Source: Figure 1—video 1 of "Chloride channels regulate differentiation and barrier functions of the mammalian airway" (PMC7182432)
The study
The authors examine how the mouse trachea develops and works with and without the chloride channel Ano1/Tmem16a, using knockout mice, single-cell RNA sequencing, staining and live imaging.

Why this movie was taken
It is the wild-type sample in a test of mucociliary clearance, the transport driven by motile cilia on the airway lining. A trachea from a newborn mouse (postnatal day 2) was cut open lengthwise and laid flat, luminal side facing the coverglass, in medium with 0.4 µm fluorescent beads at 37°C. The white dots are beads, used as flow tracers; the cells and cilia are not labelled in this movie. Single greyscale panel, Leica SP8 confocal, 10x objective, 1 frame per second for 300 s (300 frames), played at 30 frames per second. No clock or scale bar is visible. In the related figure, X is medial-lateral and Y is anterior-posterior; which end is up in the movie is not stated.

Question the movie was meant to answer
How, if at all, do the beads move over the tracheal surface, in what direction, how fast and how uniformly across the field?

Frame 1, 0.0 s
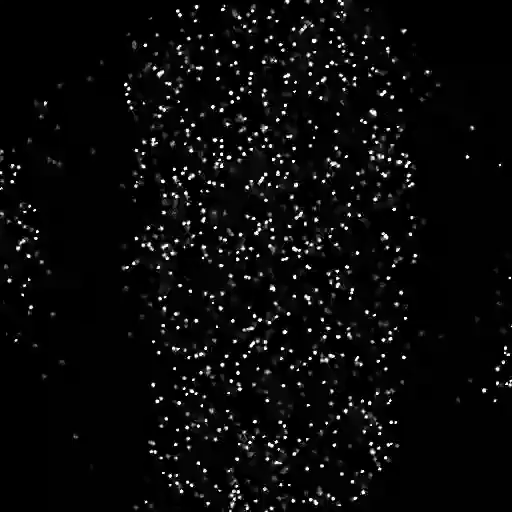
The airway lining of a newborn mouse is being tested for its ability to move fluid and particles. Multiciliated cells in this epithelium sit among secretory cells, above basal stem cells. In a working airway, cilia beat many times a second in a thin watery layer whose depth depends on salt and water transport, including chloride secretion. Secreted mucus traps particles, and because the cilia share a planar-polarised orientation, their strokes add up to transport toward the larynx. In other work on newborn mice, ciliation is still increasing and flow is patchy around birth, so at postnatal day 2 directed clearance is not a given. The beads will report whether this wild-type tissue achieves it.

At this moment beads are scattered over a broad central strip, probably the opened luminal surface, with few in the flanking zones, where the tissue may curve out of the focal plane or end. Most beads are separate, with some small groups and no large rafts, so the lining shows no obvious bulk mucus plug. Dimmer beads probably lie at other depths. A single frame cannot separate beads carried by cilia from beads drifting or stuck, so ciliary activity and the direction of any flow remain unknown.

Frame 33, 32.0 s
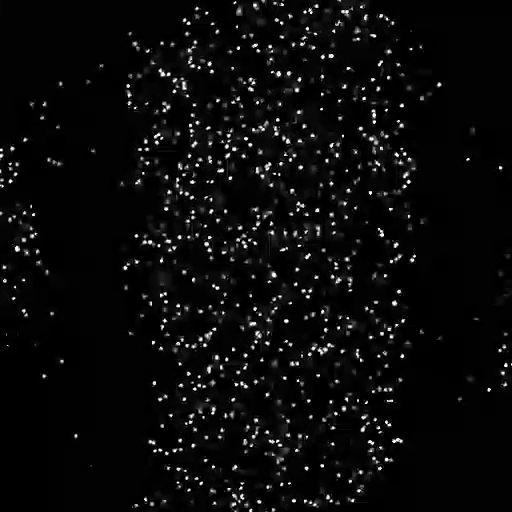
The lining is already transporting fluid directionally, as an ordered but very uneven stream. Beads can be followed continuously from second to second, and over the central strip almost all of those that move share one heading along its long axis. Beads at mid-length and in the centre of the trailing half advance only about 3-4% of the strip's width in 32 s. In the half they are heading toward, an off-centre stream nearer one margin carries beads about 16% of the width, and its fastest about 19%.

Between that stream and the opposite margin, beads travel obliquely into it, so the flow converges as well as accelerates. The margin beside the stream moves with it at about 5%, while the opposite margin barely moves. Most flank beads stay put and a few creep outward or backward, which rules out stage drift and suggests adhesion or slowly settling tissue.

Such a steady gradient is far beyond Brownian motion. Locally denser or better-aligned multiciliated cells would explain it, but slow convection could look similar. Without visible cilia or known orientation, neither cilia-driven flow nor a heading toward the larynx can be established yet.

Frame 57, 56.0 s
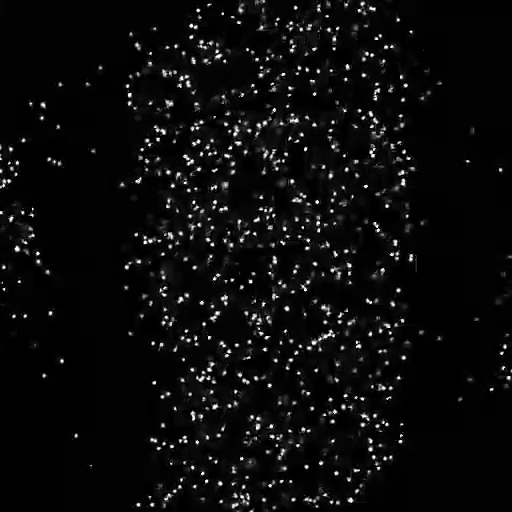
The epithelium keeps the same converging stream going, without a surge or a reversal. Mid-length beads advance about 3% of the strip's width in 24 s, those in the centre of the trailing half nearly as much, and those in the off-centre fast stream about 11%, with the fastest near 17%. One margin is almost still, but the margin beside the stream still moves by about 4%, so the two sides of the airway strip are not equivalent. Flank beads mostly stay in place, so the field is not drifting.

A bead-poor patch becomes clearer after about 48 s in the faster half, on the side from which beads are feeding obliquely into the stream. Fluid leaving this area faster than the slower fluid behind replaces it could open such a gap, as could beads leaving the focal plane.

Regional differences in the number or alignment of multiciliated cells would fit this pattern. Convection remains possible, and the persistent direction alone does not establish effective clearance.

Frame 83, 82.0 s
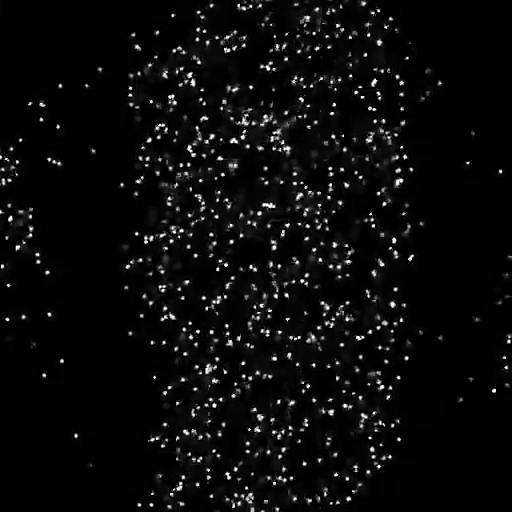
The lining sustains its fast stream while the rest of the strip moves slowly with it. Over 26 s, beads in the stream advance about 11% of the strip's width and the fastest about 18%. Beads at mid-length and in the centre of the trailing half advance about 3%, and those near the trailing end about 1%. The margin beside the stream follows at about 4%, while the opposite margin and the flanks hardly move, so stage drift still cannot explain the motion.

Beads approaching the stream from the slower side keep moving obliquely, and loose patches form and rearrange as they go, some entering the edge of the earlier bead-poor zone. This is what beads suspended in a sheared, converging fluid layer or in loose mucus should do, and not what a rigid raft would do.

The graded speed would fit locally stronger or better-aligned ciliary beating, but beads higher above the cilia or convection could also produce it. There is no sudden acceleration, and transport toward the larynx remains unproven.

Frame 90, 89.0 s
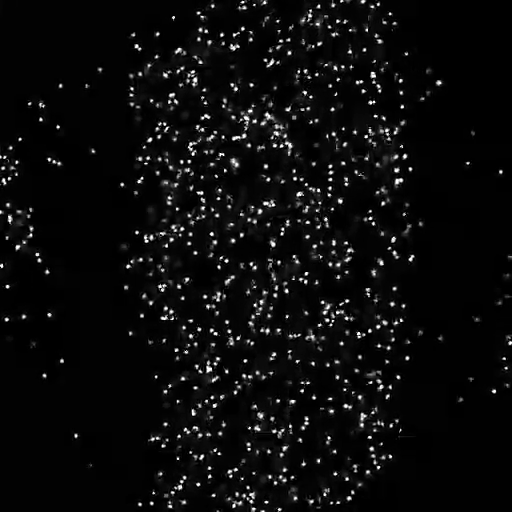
The lining keeps its graded pattern of transport over these 7 s. Beads in the fast stream advance by about 3% of the strip's width, some by nearly 5%, while a nearby loose cluster changes its internal arrangement but makes less net progress. Beads at mid-length and in the centre of the trailing half both creep by just under 1%, so the slow region extends well beyond mid-length and is not motionless. The margin away from the stream and the flanks hardly move.

Near-still beads close to moving ones suggest that neighbouring beads are held differently, probably some adherent to mucus or the cell surface and others suspended in moving fluid. Differences in bead height could do the same. Locally effective multiciliated cells could drive this movement, but the interval is too short to show true acceleration, and convection is not excluded. Clearance toward the larynx remains unestablished.

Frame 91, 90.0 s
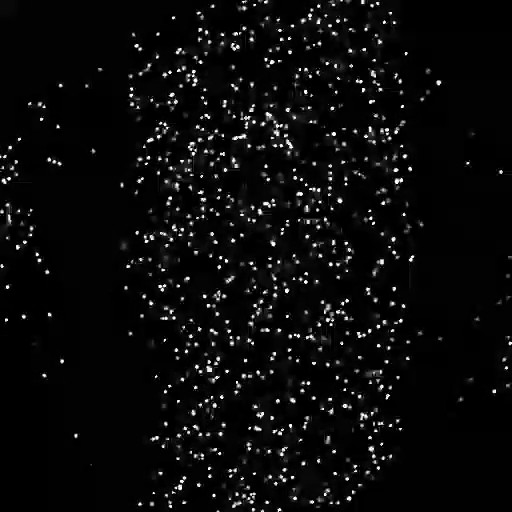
The lining's transport simply continues across this second. Beads in the fast stream move on by about 0.4-0.5% of the strip's width, close to their rate in the preceding seconds, and those at mid-length by less than 0.1%, all within a bead's width. No surge or coordinated stroke carries the field, although a stroke lasting a fraction of a second could not be resolved at this frame rate.

A minority of faint spots have no partner in the other frame, but the whole image also sharpens abruptly here, probably from video compression. About 94% of the beads now visible lie within a small step of a bead one second earlier. The continuous creep and stream are therefore the main transport in this focal plane, and a large population of unseen faster beads is unlikely. What drives it, and whether it heads toward the larynx, remain open.

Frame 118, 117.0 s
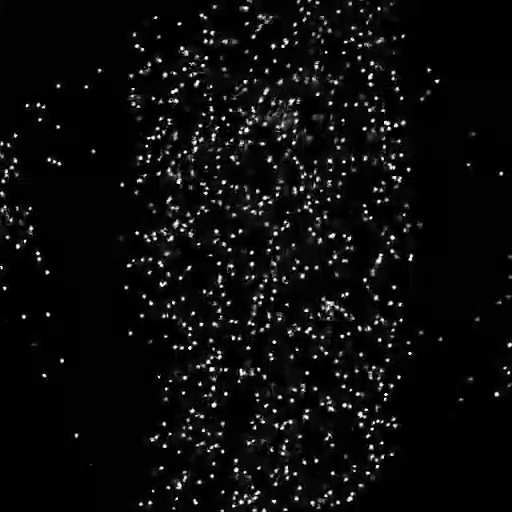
The lining keeps its graded transport. In 27 s, beads in the fast stream advance about 10% of the strip's width, slightly slower than before. The crowded cluster on its slower side advances by roughly 5-6% and slants toward the stream. Mid-length beads and those in the centre of the trailing half move about 2-3%. The margin beside the stream has slowed to about 2%, roughly half its earlier pace, while the other margin and the flanks stay nearly still.

Slowing along that margin while the stream beside it continues means that the decline is local. Beads there may be settling onto mucus or the cell surface, or local drive may be weakening.

From about 104 s the advancing cluster loses its separate beads and becomes a hazy patch, with a bead-poor area behind it. Crowding at several depths, or compression, probably explains the haze, because a bead creeping this slowly would not smear during a single scan. Regionally stronger or better-aligned multiciliated cells probably explain the uneven flow, but convection remains possible and the larynx end is unknown.

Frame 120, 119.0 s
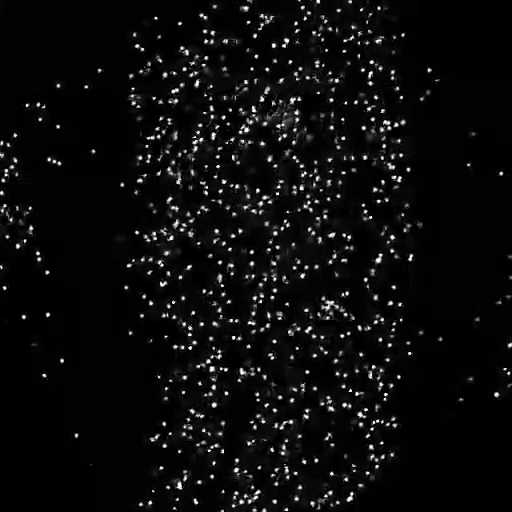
The lining's transport continues unchanged over these 2 s. Beads in the fast stream move on by about half a percent of the strip's width, and those around the bead-poor area, the compact group near mid-length and the flanks by much less, all within about a bead's width. Such small steps are what the flow of the preceding half-minute predicts, so they do not mean that ciliary drive has stopped or surged.

The hazy patch keeps its place among its neighbours, with some distinct beads beside it. Crowding in mucus or at different depths, or compression, remains the likely reason for the haze. Few beads lack a nearby partner in the earlier frame, so there is no sign of a faster population passing through.

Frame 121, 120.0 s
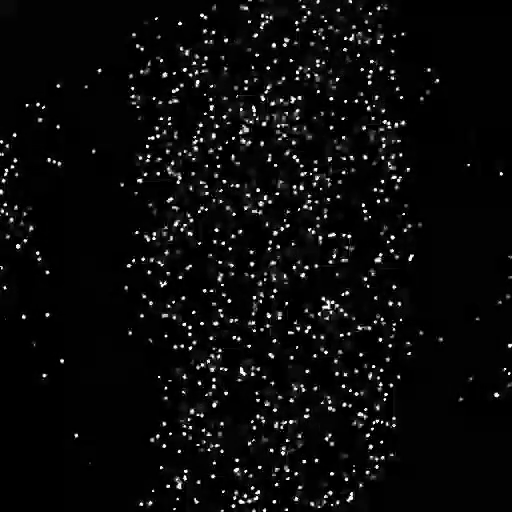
The lining's transport continues unchanged over this second. Beads in the fast stream advance by about 0.4% of the strip's width, as in the seconds before, and the compact group near mid-length and the margin and flank beads shift by less than can be resolved. This does not show that cilia have paused.

The hazy patch in the faster half resolves into separate bright and faint beads as the whole image sharpens abruptly, as it did at 90 s, so its haze was mostly compression and is poor evidence for a mucus strand. The beads there are still fairly crowded, which converging flow or loose mucus could explain. The neighbouring bead-poor area persists, though faint spots make its edge less distinct.

Nearly all beads in the refreshed image match a bead in the earlier frame, so the creep and the stream, and not a hidden faster layer, account for the transport seen here. Ciliary drive and a heading toward the larynx are still unproven.

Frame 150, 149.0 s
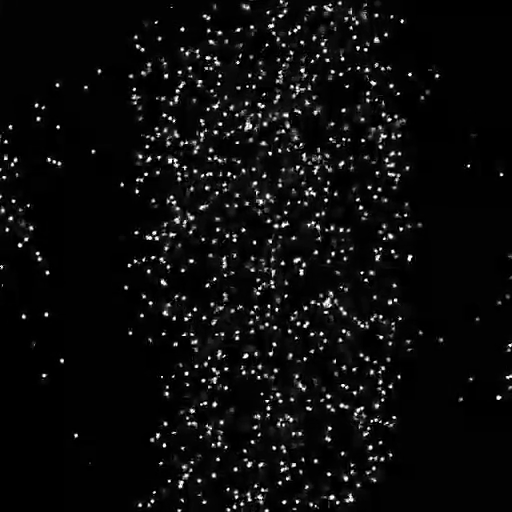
The lining keeps moving fluid toward the same end, and speed differs clearly across the width of the faster half. Beads in the off-centre stream advance about 10% of the strip's width in 29 s and the fastest about 15%. Beads feeding in from the slower side cover only about 3-6%, shifting sideways toward the stream by 2-3% as they go. The margin beyond the stream moves about 2-3%, the other margin almost nothing.

Mid-length beads now advance only about 2%, against 3-4% in the first 90 s, and those in the centre of the trailing half about 2%. Weakening drive, beads sinking into slower fluid next to the cells, or mucus increasingly holding them could cause this slowing. So could convection dying away after mounting. In one flank a few beads creep by several percent in the main heading, so not every flank bead is stuck.

The crowds rearrange as they advance, which fits suspension in fluid or loose mucus more than a rigid raft. Regionally different, obliquely aligned multiciliated cells could probably produce this converging stream, but the larynx end remains unknown.

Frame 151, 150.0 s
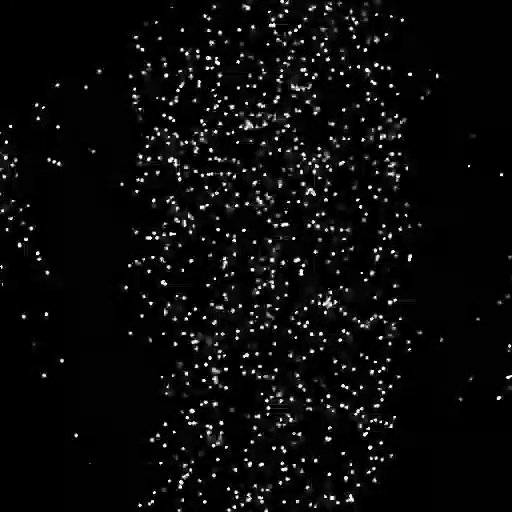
The lining's transport continues unchanged over this second. Beads in the fast stream move on by about a quarter of a percent of the strip's width, near their rate in the preceding seconds. Compact groups around mid-length and most beads on the margins and flanks stay within a small fraction of a bead's width. This near-stillness does not mean that cilia have paused.

Many faint spots appear, disappear or separate from short streaks, mostly within the central strip. The whole image refreshes abruptly at 30 s intervals (90, 120 and now 150 s), which points mainly to compression. Since more than 95% of the beads in the refreshed image lie close to one in the earlier frame, this turnover shows neither a ciliary surge nor a hidden stream of fast beads. Ciliary drive and direction toward the larynx remain unproven.

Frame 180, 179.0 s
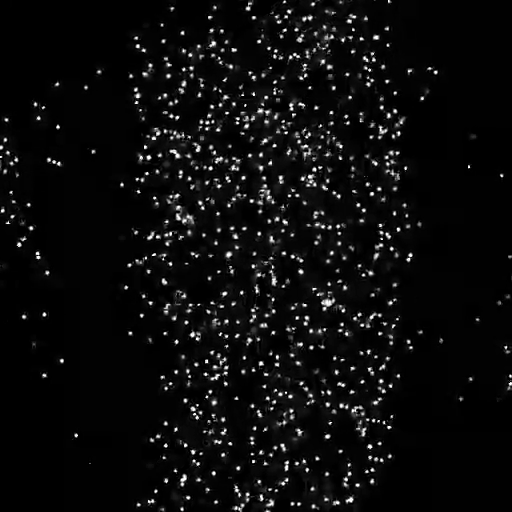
The lining keeps transporting fluid slowly toward the same end, with neighbouring regions still moving at different speeds. In the more mobile half, a loose, partly faint bead patch advances by roughly 6-8% of the strip's width in 29 s, and a compact group just behind it by about 4%. The group near mid-length creeps only 1-2%. A crowded group in the opposite half, together with the margin and flank beads, stays almost fixed.

The loose patch also shifts slightly sideways toward the strip's midline, while another crowded patch across the midline appears to shift the opposite way. This could reflect locally converging flow, perhaps from multiciliated cells whose beat directions are not fully aligned, but bead exchange makes the paths uncertain. The beads in these patches rearrange as they advance, which fits suspension in fluid or loose mucus more than a rigid raft.

Steady creep without a surge suggests a sustained driver, probably patchy ciliary beating. Convection remains possible, and transport toward the larynx is still unproven.

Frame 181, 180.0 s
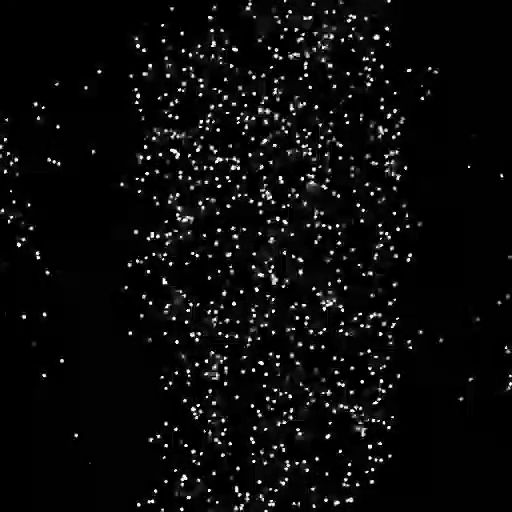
The lining's transport continues unchanged over this second. Beads in the fast stream move on by about 0.3% of the strip's width, as in the seconds before, while the groups around mid-length, the crowded group in the opposite half and the margin and flank beads stay well within a bead's width. This does not mean that cilia have paused.

Within the central strip, many faint spots appear, vanish or separate, but the image refreshes here as it did at 90, 120 and 150 s, and nearly all beads still have a close partner in the earlier frame. The turnover is therefore no evidence of a ciliary surge.

The loose patch in the faster half now looks less compact, as a scatter of separate beads, so its outline was partly blurred. The sideways convergence I described at 179 s does not depend on that outline, because individual beads on the slower side have been moving obliquely toward the stream. Ciliary drive and direction toward the larynx remain unproven.

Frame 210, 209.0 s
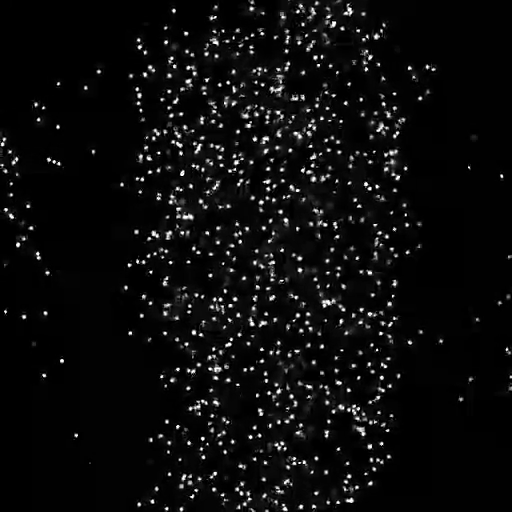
The lining keeps transporting beads toward the same end, but more of the strip has nearly stopped. Beads in the fast stream advance about 7-8% of the strip's width in 29 s, a loose group near the midline 4-10% with its members exchanging, and mid-length beads only about 1%. The margin beside the stream, which moved about 5% per half-minute in the first 90 s, now moves only about 1%. A bright clump closer to the other margin stays put, as do a compact group in the opposite half and the flank beads.

My earlier idea that the fixed beads might sit in still fluid now looks unlikely for most of those in the flanks. Free 0.4 µm beads in watery medium should diffuse on the order of 10 µm in this time, yet these barely shift, so they are probably stuck to tissue, mucus or the coverglass. They therefore cannot report whether nearby cilia are beating. The beads slowing on the strip may be going the same way, but weaker drive would look similar.

The persistent heading fits sustained ciliary drive confined to part of the lining. Convection and the unknown larynx end still leave clearance unproven.

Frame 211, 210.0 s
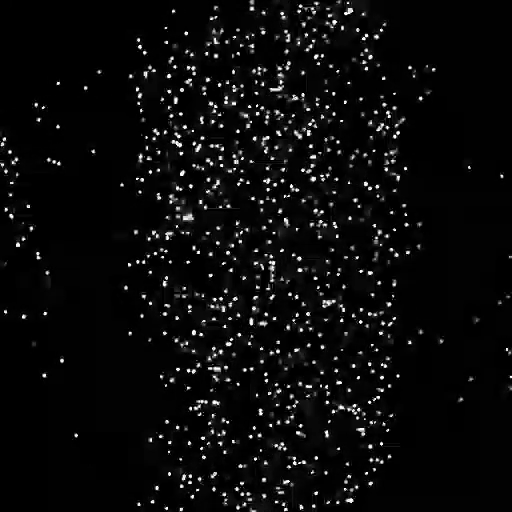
The lining's transport continues unchanged over this second. Beads in the fast stream move on by about 0.3% of the strip's width, and the clump near one margin, the groups around mid-length, and the margin and flank beads stay within about a bead's width. This does not mean that cilia have paused.

Within the central strip, many faint spots appear, fade or separate. A smudge lying along the long axis near mid-length sharpens into a short file of spots, which could be beads on a mucus strand or successive traces of moving ones. However, the image refreshes here, as it has every 30 s, so neither reading is secure.

In another bead assay, wild-type mouse trachea moved beads at about 47 µm/s (PMC8008965). A bead that fast would jump past its neighbours between frames and be unmatchable, yet all but about 4% of the beads here have a close partner one second earlier. This newborn lining therefore shows no sizeable population moving at that pace in the focal plane. Ciliary drive and direction toward the larynx remain unproven.

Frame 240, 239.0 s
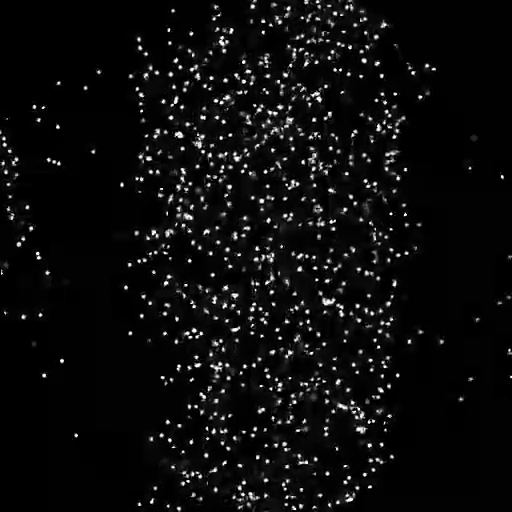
The lining still moves beads slowly toward the same end, and the uneven transport now gathers more of them into a crowd near the midline of the more mobile half. This crowd advances by roughly 4-6% of the strip's width in 29 s while its members exchange. The groups around mid-length barely shift, and the margin and flank beads stay fixed, so stage drift still cannot explain the motion. Slower flow ahead of faster flow, or loose mucus, could produce such crowding, and patchy ciliation is a plausible cause of either.

The bright clump I described near one margin at 209 s loosens into separate beads without travelling, so those beads are probably adherent, and its compactness was partly compression. The short file near mid-length also persists, though less neatly, along the axis of creep. Beads held on mucus would fit, but compression traces remain possible.

The unchanged heading supports a sustained driver. It does not separate cilia from convection or identify the larynx end.

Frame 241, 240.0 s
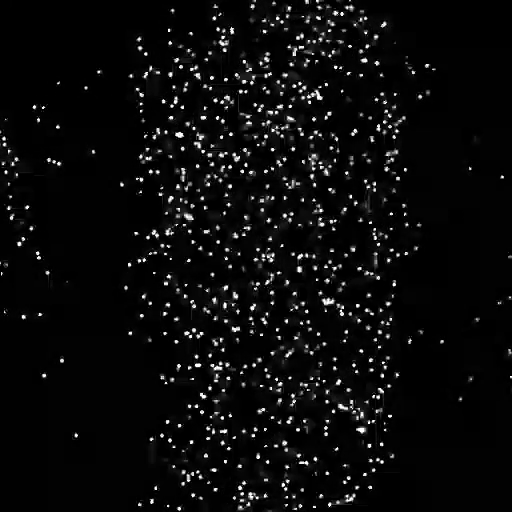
The lining's transport continues unchanged over this second. Most matched beads, including the groups around mid-length, those on the margins and those in the flanks, stay within about a bead's width, and beads in the fast stream move on by about 0.3% of the strip's width. The crowd near the midline had been covering only about 0.1-0.2% per second, so its stillness fits continued slow creep and does not mean that cilia have paused.

That crowd now separates into individual bright and faint beads, spread more evenly among their neighbours. The image refreshes here, as it has every 30 s, so the gathering I described at 239 s was probably partly compression, and it is weak evidence for slower flow ahead or for loose mucus. Faint spots also turn over within the central strip, but fewer than 3% of beads lack a close partner, so this does not indicate a faster flow carrying beads out of reach. Ciliary drive and direction toward the larynx remain unproven.

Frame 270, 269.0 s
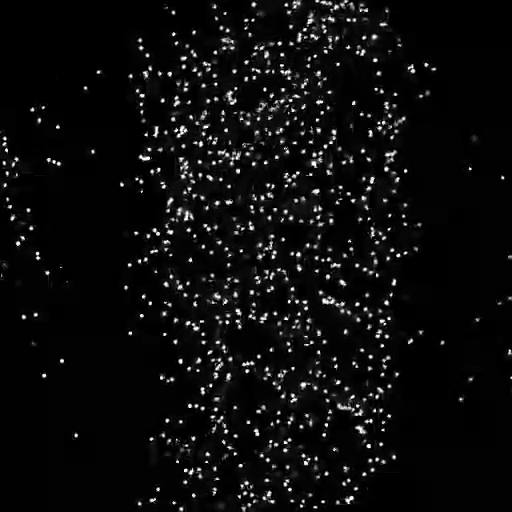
The lining keeps carrying beads toward the same end, with the fast flow now confined to a narrow stream. Beads in it advance about 8% of the strip's width in 29 s and the fastest about 18%, as fast as ever. A loose crowd near the midline of the same half advances by roughly 4-8% while its members exchange, a small group behind it about 3%, and the mid-length group about 2%. In the opposite half, a short row of beads and most margin and flank beads hardly move, so the field is not drifting.

The margin beside the stream, mobile in the first 90 s, is now almost still. Between it and the advancing beads, a bead-poor band becomes longer. Beads may be leaving it faster than the slower fluid behind replaces them, as so sharp a side-to-side speed difference would produce, though departure from the focal plane could do the same.

This gradient fits patchy, sustained ciliary drive. One flank bead shifts by about a bead's width, so my 209 s view that the flank beads are stuck may not hold for all. Convection and the larynx end remain unresolved.

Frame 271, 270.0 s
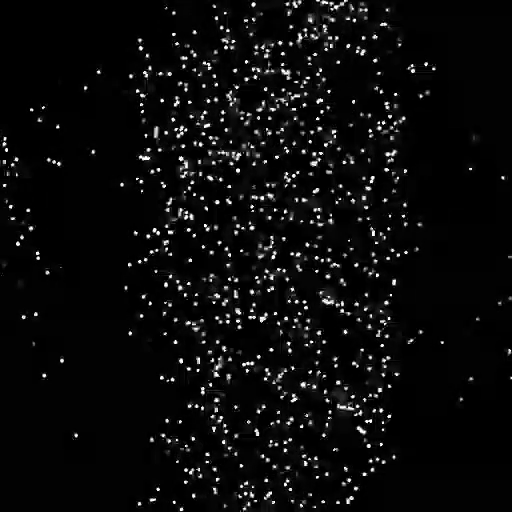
The lining's transport continues unchanged over this second. Most matched beads, including the groups around mid-length and those on the margins and flanks, stay within about a bead's width, and beads in the fast stream move on by about a quarter of a percent of the strip's width. This fits continued flow at the previous pace and does not mean that cilia have paused.

The crowd near the midline again separates into individual beads, and many faint spots turn over, but the image refreshes here as it has every 30 s and fewer than 4% of beads lack a close partner, so neither shows a ciliary surge. The bead-poor band beside the near-still margin survives the refresh, which makes a real shortage of beads there more likely. Uneven flow or loss from focus could explain it.

Flank beads scatter by much less than a bead's width in this second, so a shift of a full bead's width, as one made by 269 s, is real slow movement of a loosely held bead. Ciliary drive and direction toward the larynx remain unproven.

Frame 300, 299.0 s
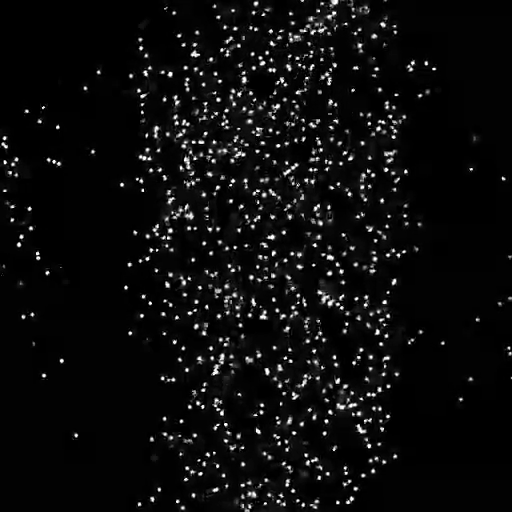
The lining ends the recording with one heading kept throughout and a narrow fast stream still running off-centre in the leading half. Its typical beads advance about 8% of the strip's width in 29 s and its fastest about 18%, as at the start. Around it the lining has quietened. Mid-length beads and those in the centre of the trailing half now move only about 1-2%, against 3-4% in the first 90 s, and both margins are almost still.

Beside the stream, a small bead-free pocket advances about 4-5% of the width, shifting sideways by a similar amount with the beads around it. This pocket therefore travels with fluid or loose mucus and is not a fixed feature of the epithelium. Its oblique path follows the same convergence into the stream seen since the start. Multiciliated cells with regionally different beat axes could produce it, and so could fluid drawn in by one strong zone. One or two flank beads shift slightly beside still neighbours, so a few may be only loosely held.

The persistent heading fits sustained but spatially restricted ciliary drive. The spreading slowness may mean beads caught on mucus or cells, weakening cilia, or convection dying away. Without known orientation, effective clearance remains unproven.

